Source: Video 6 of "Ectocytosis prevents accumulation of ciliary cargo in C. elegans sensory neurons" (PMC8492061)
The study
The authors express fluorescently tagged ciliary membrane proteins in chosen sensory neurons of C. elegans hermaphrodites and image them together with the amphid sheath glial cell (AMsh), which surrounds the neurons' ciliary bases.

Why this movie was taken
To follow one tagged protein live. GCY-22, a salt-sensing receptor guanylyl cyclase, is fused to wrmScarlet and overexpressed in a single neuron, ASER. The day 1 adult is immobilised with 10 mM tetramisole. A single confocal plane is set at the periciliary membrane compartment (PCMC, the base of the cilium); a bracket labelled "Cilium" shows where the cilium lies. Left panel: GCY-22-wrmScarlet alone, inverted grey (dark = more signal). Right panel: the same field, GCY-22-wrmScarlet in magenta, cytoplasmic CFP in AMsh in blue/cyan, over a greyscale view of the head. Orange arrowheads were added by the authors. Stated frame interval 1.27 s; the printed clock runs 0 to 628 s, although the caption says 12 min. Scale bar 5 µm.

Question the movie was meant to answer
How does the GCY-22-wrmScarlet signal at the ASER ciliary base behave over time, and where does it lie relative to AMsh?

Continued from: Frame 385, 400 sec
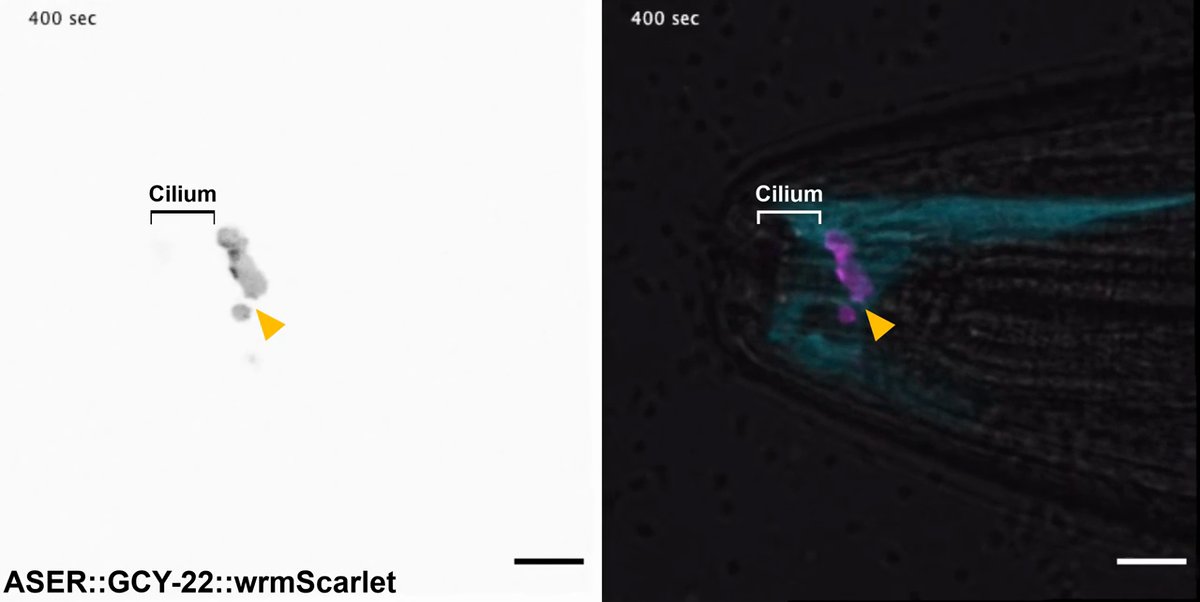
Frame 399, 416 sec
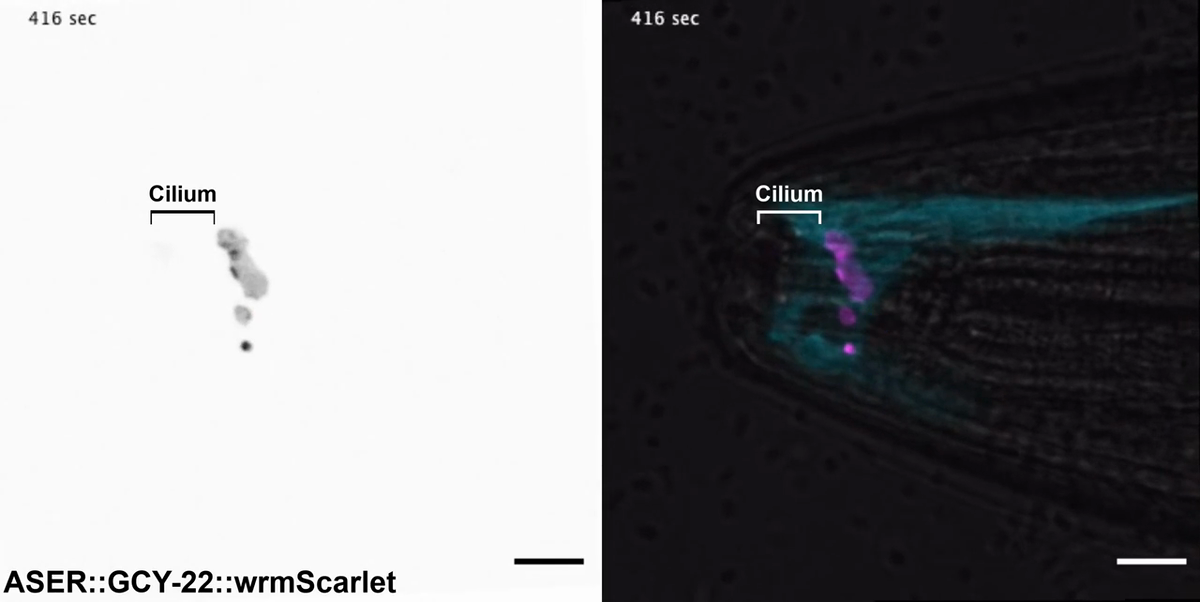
A compact, strongly labelled GCY-22 body appears in the AMsh territory between 400 and 404 s, about 2.5 µm from ASER's second bulb, then holds its place to 416 s. It is almost certainly the first shed body back in focus. The faint smudge, about 1 µm away, disappears in the same image, and an abrupt noseward step with brightening repeats what that body has already done. The second bulb is not the source: its total GCY-22 signal stays the same across the appearance, although the new spot is almost as strong as the whole bulb. The receptor was therefore still concentrated minutes after shedding, which argues against wholesale degradation.

The sudden return suggests that the body moves along an oblique path, nearer the focal plane when it lies noseward, and that this time it stops there.

The bulb stays in place and the GCY-22-free gap from ASER persists, supporting lasting separation. The compact body overlaps CFP-positive AMsh cytoplasm, consistent with glial capture, though one plane still cannot show that it is enclosed. The PCMC remains loaded.

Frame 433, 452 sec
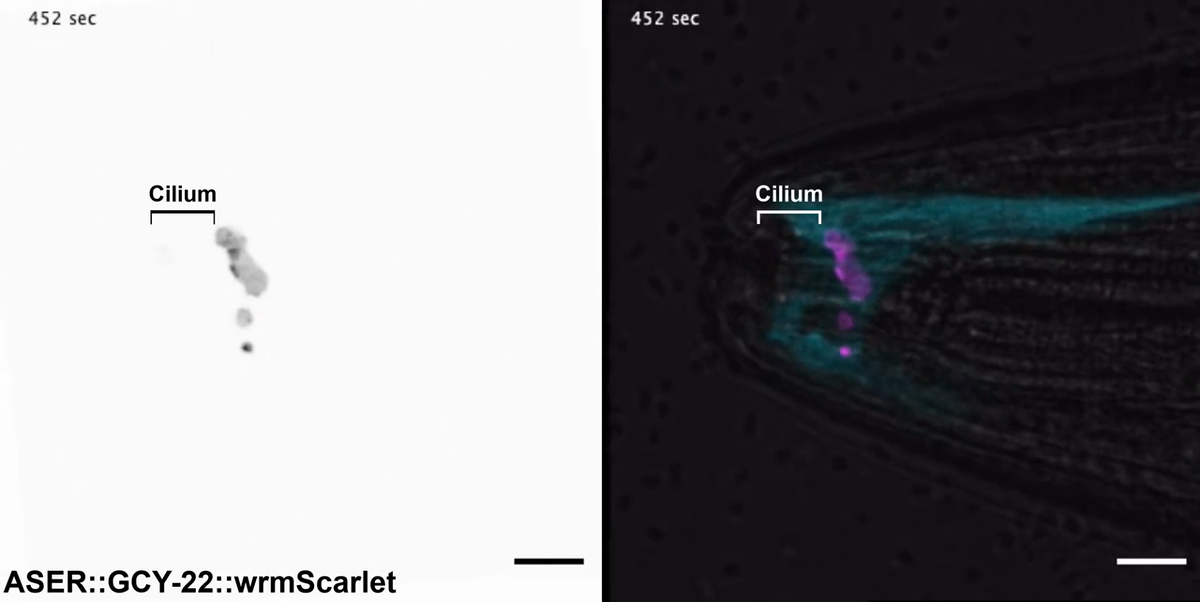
ASER and its second bulb stay separate, and the GCY-22-free gap between them widens from about 0.7 to 1 µm as the bulb settles away from the PCMC. The gap now falls to background and shows no sign of elastic return, which adds support for complete scission. The bulb keeps its size but loses about a quarter of its GCY-22 signal, far more than the PCMC loses over the same time. A slight drop out of focus would explain this. Loss of membrane in pieces is possible, but no fragment is seen leaving and the bulb does not shrink.

The compact GCY-22 body near the edge of the AMsh cytoplasm holds its place for these 36 s, only briefly flattening and dimming slightly. No second smudge reappears, as expected if this is the first shed body. It is far steadier than during its earlier wandering, so something now holds it. Docking on AMsh or enclosure in a glial compartment would suit this, but uptake is still unproven. ASER's base remains loaded, with no new protrusion.

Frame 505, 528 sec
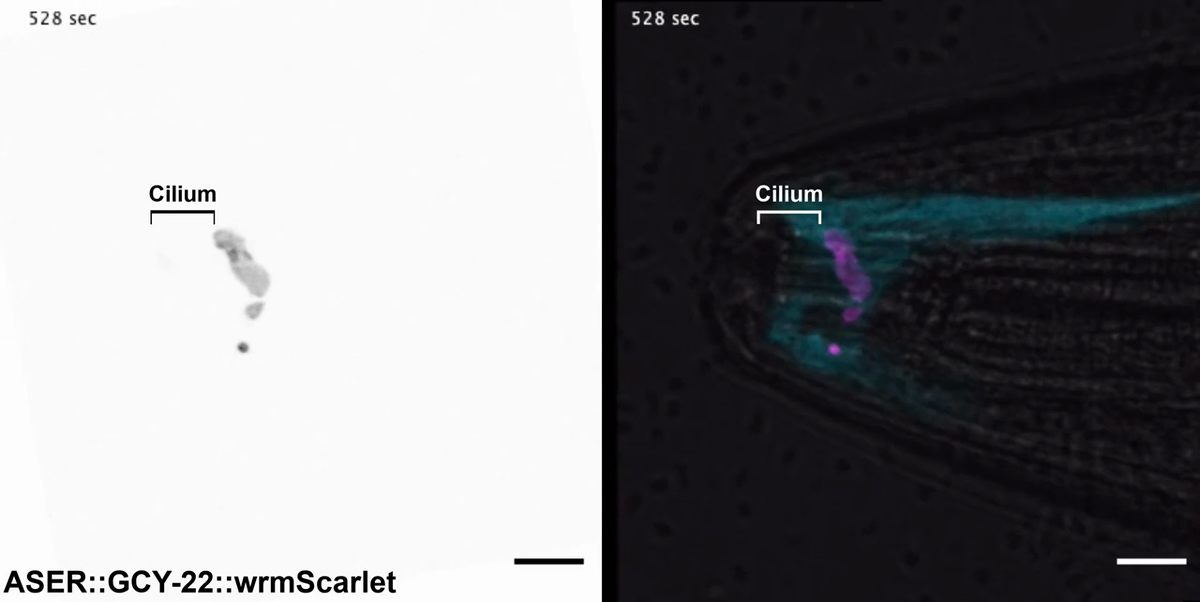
ASER's second bulb drifts back toward the PCMC, so its separation looks less secure than at 452 s. The bulb moves about 1 µm tailward and toward the base, mostly in small steps, carrying it out of the centre of the CFP-poor gap toward the AMsh cytoplasm on the gap's tailward side. It elongates from about 472 s, and by 504 s it has become a wedge tapering toward ASER, leaving a pale gap of about 0.4 µm at 528 s. A thin tether could be shortening and drawing the bulb back, or the surrounding AMsh pocket could be pushing a free bulb. Neither a bridge nor fusion is resolved.

The compact GCY-22 body stays round and bright at the AMsh edge and shifts about 0.3 µm noseward. The two bodies move apart, so head drift alone cannot explain this, and any tie between them must be loose. Uptake remains unproven.

One of the two dense patches on the PCMC's edge shrinks from about 500 s and is gone at 512 s, just as a dense streak appears about 0.8 µm away across the base. Receptor-rich membrane or an endosome may have moved there, or a different level of the base may have come into focus. The other patch remains, so this is not a general spreading of receptor.

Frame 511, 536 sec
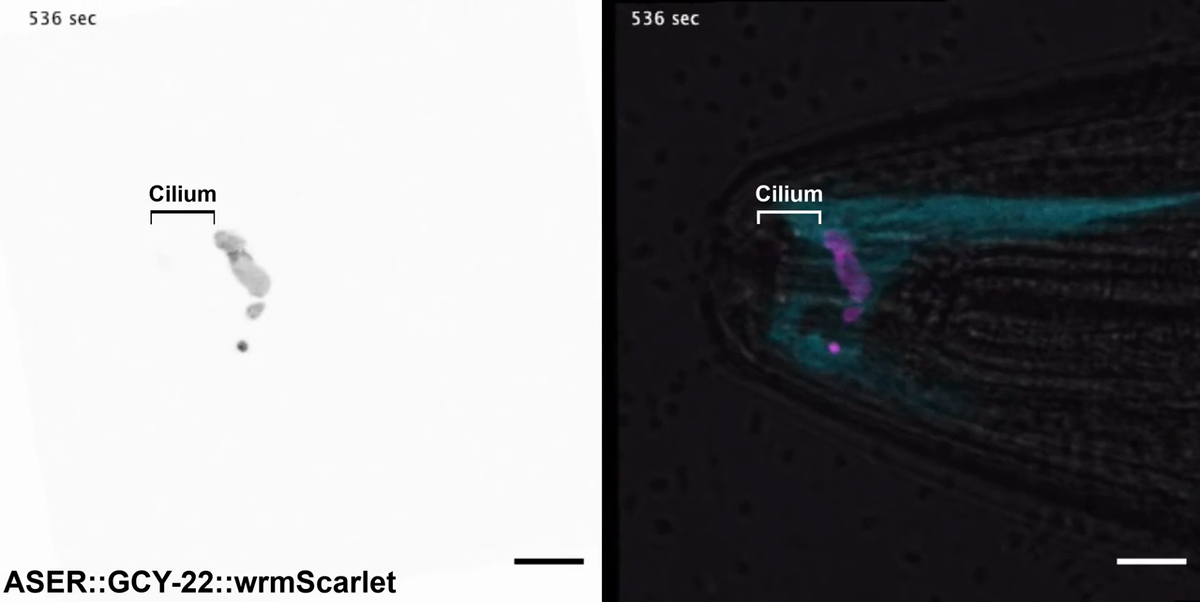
ASER and its second bulb hold their arrangement over these 8 s. The bulb's drift back toward the PCMC has paused: the narrow GCY-22-poor gap neither closes nor widens, and the bulb keeps roughly its wedge shape, with changes no larger than frame-to-frame variation. A steadily shortening tether would be expected to keep closing the gap, so this stall gives that idea no further support. However, 8 s is short compared with the slow, stepwise approach before it, and a slack tether or pressure from the surrounding AMsh pocket both remain possible.

The compact GCY-22 body also stays at the edge of the AMsh cytoplasm, still round and strongly labelled, with only tiny displacements that reverse. Its receptor is therefore still concentrated, as expected if it is docked on AMsh or held in a glial compartment, but enclosure is not shown. The PCMC remains loaded and forms no new protrusion.

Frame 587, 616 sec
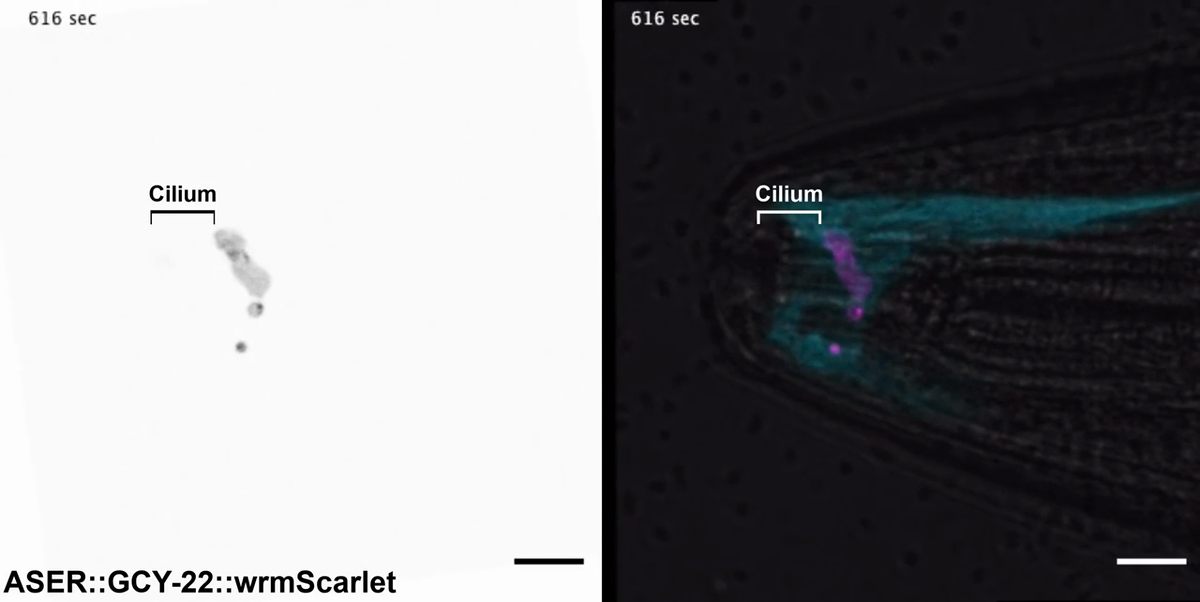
ASER's second bulb rounds up into what looks like a membrane-bound vesicle, about 1.2 µm across. The wedge shortens between 540 and 548 s, and by 552–556 s GCY-22 forms a rim around a paler centre. A dense spot appears at 540 s on the tailward side, facing the PCMC, roughly doubles in strength by 560 s and persists to 616 s, while the opposite rim becomes faint. A receptor confined to the limiting membrane would give a rim in a plane through the vesicle's middle. The bulb's signal relative to the PCMC returns to what it was just after scission, so its earlier pallor was probably focus, not lost membrane. The dense spot lies on the side where the earlier punctum rejoined, so it may be that same receptor-rich patch turning into view, or a fold.

Loss of the taper suggests that pulling or squeezing has eased. However, the bulb comes closer to ASER, to about 0.15 µm near 584–600 s, and the space between them no longer falls to background, so a fine link or contact is possible. The bulb now overlaps CFP-positive AMsh on the tailward side of the gap.

The compact GCY-22 body holds its place at the AMsh edge, as expected if docked or enclosed, though uptake remains unproven. The PCMC stays loaded and forms no new protrusion.

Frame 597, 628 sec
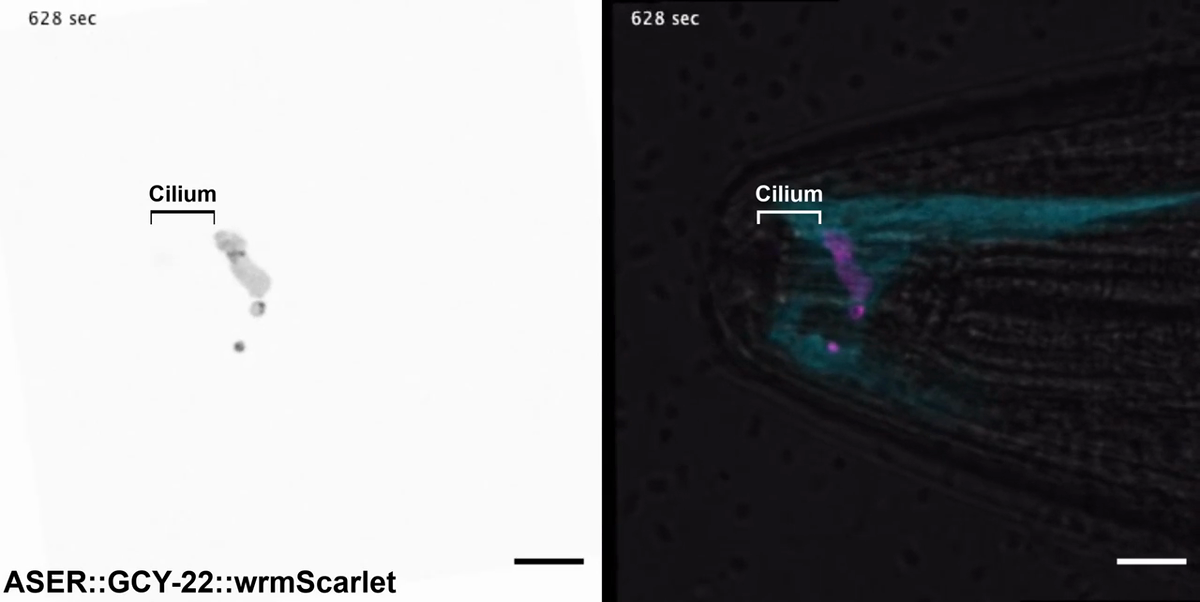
ASER and its shed membrane hold the same arrangement through the last 12 s. The second bulb keeps its round shape and the dense side facing away from the nose, although the noseward rim now hardly stands out from the centre; this still supports a stable vesicle rather than a brief shape change. The bulb and the compact body shift by at most about 0.2 µm, too little to show transport. The bulb still almost touches the PCMC, so contact or a fine link remains possible, while the compact body stays concentrated at the AMsh edge.

Over about 10 min, ASER released one receptor-rich piece quickly and apparently a second after minutes on a narrow neck, yet its base is still the main site of GCY-22. The base's signal has fallen by roughly 60%, but since about 408 s the detached compact body has faded by the same third as the base, so bleaching probably explains much of the loss. Local budding seems to export GCY-22 membrane from the PCMC into the AMsh territory, piece by piece. Glial capture is the likely fate, but whether AMsh pulls the membrane off or encloses it cannot be settled in this plane.

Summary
ASER senses salt through GCY-22, which normally works in its cilium. Here the overexpressed receptor instead loads the PCMC, where AMsh surrounds the ciliary base, and the cilium shows only a faint distal spot in this plane. ASER appears to export some of this membrane by budding. At 0 s a forked protrusion extends from the PCMC; it constricts, and its tip separates between 8 and 12 s, lying in the AMsh territory by 20 s. The shed body rests until 56 s, then moves tailward in abrupt steps of about 1 µm and wanders, dimming when tailward and brightening when noseward, as expected of a path crossing the focal plane. The remaining stump becomes a bulb on a neck that stays narrow for minutes, loses about half its GCY-22 between about 244 and 268 s, and parts between 340 and 352 s. The compact GCY-22 body seen from 404 s is almost certainly the first one refocused: the faint smudge vanishes in the same image and the second bulb loses no signal. The second bulb drifts back toward the base (452–528 s), then rounds into a vesicle-like body (540–628 s). ASER's base stays labelled but loses roughly 60% of its signal, probably largely by bleaching, since the detached body and the base fade by the same third after 408 s.

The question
The movie answers partly. For behaviour over time, GCY-22-wrmScarlet stays concentrated at the ASER ciliary base while receptor-rich pieces leave from one protrusion. The first release is clear (8–12 s); the second is likely (340–352 s, with a gap at background level by 452 s), but the bulb nearly touches the base again at 628 s, so a fine link remains possible. For position, the PCMC lies against AMsh. The second bulb starts in a CFP-poor gap in AMsh and ends overlapping the CFP-positive cytoplasm at the gap's tailward side, and the compact body overlaps AMsh cytoplasm near its edge (404–628 s). That fits glial capture; in other work, ectosomes shed from the ciliary base are taken up by surrounding glia or released (PMC12633741). A single plane cannot show enclosure here, and neither body travels away toward the AMsh soma, as vesicles in the paper's DiI movie do over minutes.

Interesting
1. ASER buds twice from the same protrusion, beside the CFP-poor gap, but the first cut follows its constriction within seconds, while the second neck lasts for minutes, thins in one step and then holds for over a minute. The site may be specialised, with scission needing tension or machinery beyond narrowing. Confidence is moderate for the site and low for the mechanism. AMsh actively engulfs AFD endings through glial CED-10/Rac1 (PMC8079151), so blocking CED-10 or actin in AMsh, while timing ASER necks, would test glial pulling.

2. The second bulb is about 1.2 µm across, larger than the small puncta ASER sheds with TSP-6 in the paper's companion movie, and carries one dense patch. A similar patch on the bulb before the cut slid along its side, separated as a punctum and rejoined, so the patch may be a lasting receptor-rich domain. Confidence is moderate for the size and the punctum's path, low for the identity of the later patch. Correlative electron microscopy, or z-stacks with a second membrane marker and an AMsh membrane marker, would resolve its structure and enclosure.

3. The shed body's steps are abrupt, up to 1.3 µm between images 4 s apart, yet they reverse and then stop, which fits neither slow diffusion nor steady motor transport to the soma. It may move in a glial compartment or be released and recaught along a fold of AMsh. Confidence is low, because movement in depth is not measured. Fast volumetric imaging with an AMsh membrane marker and a pH-sensitive tag on GCY-22 would distinguish these.

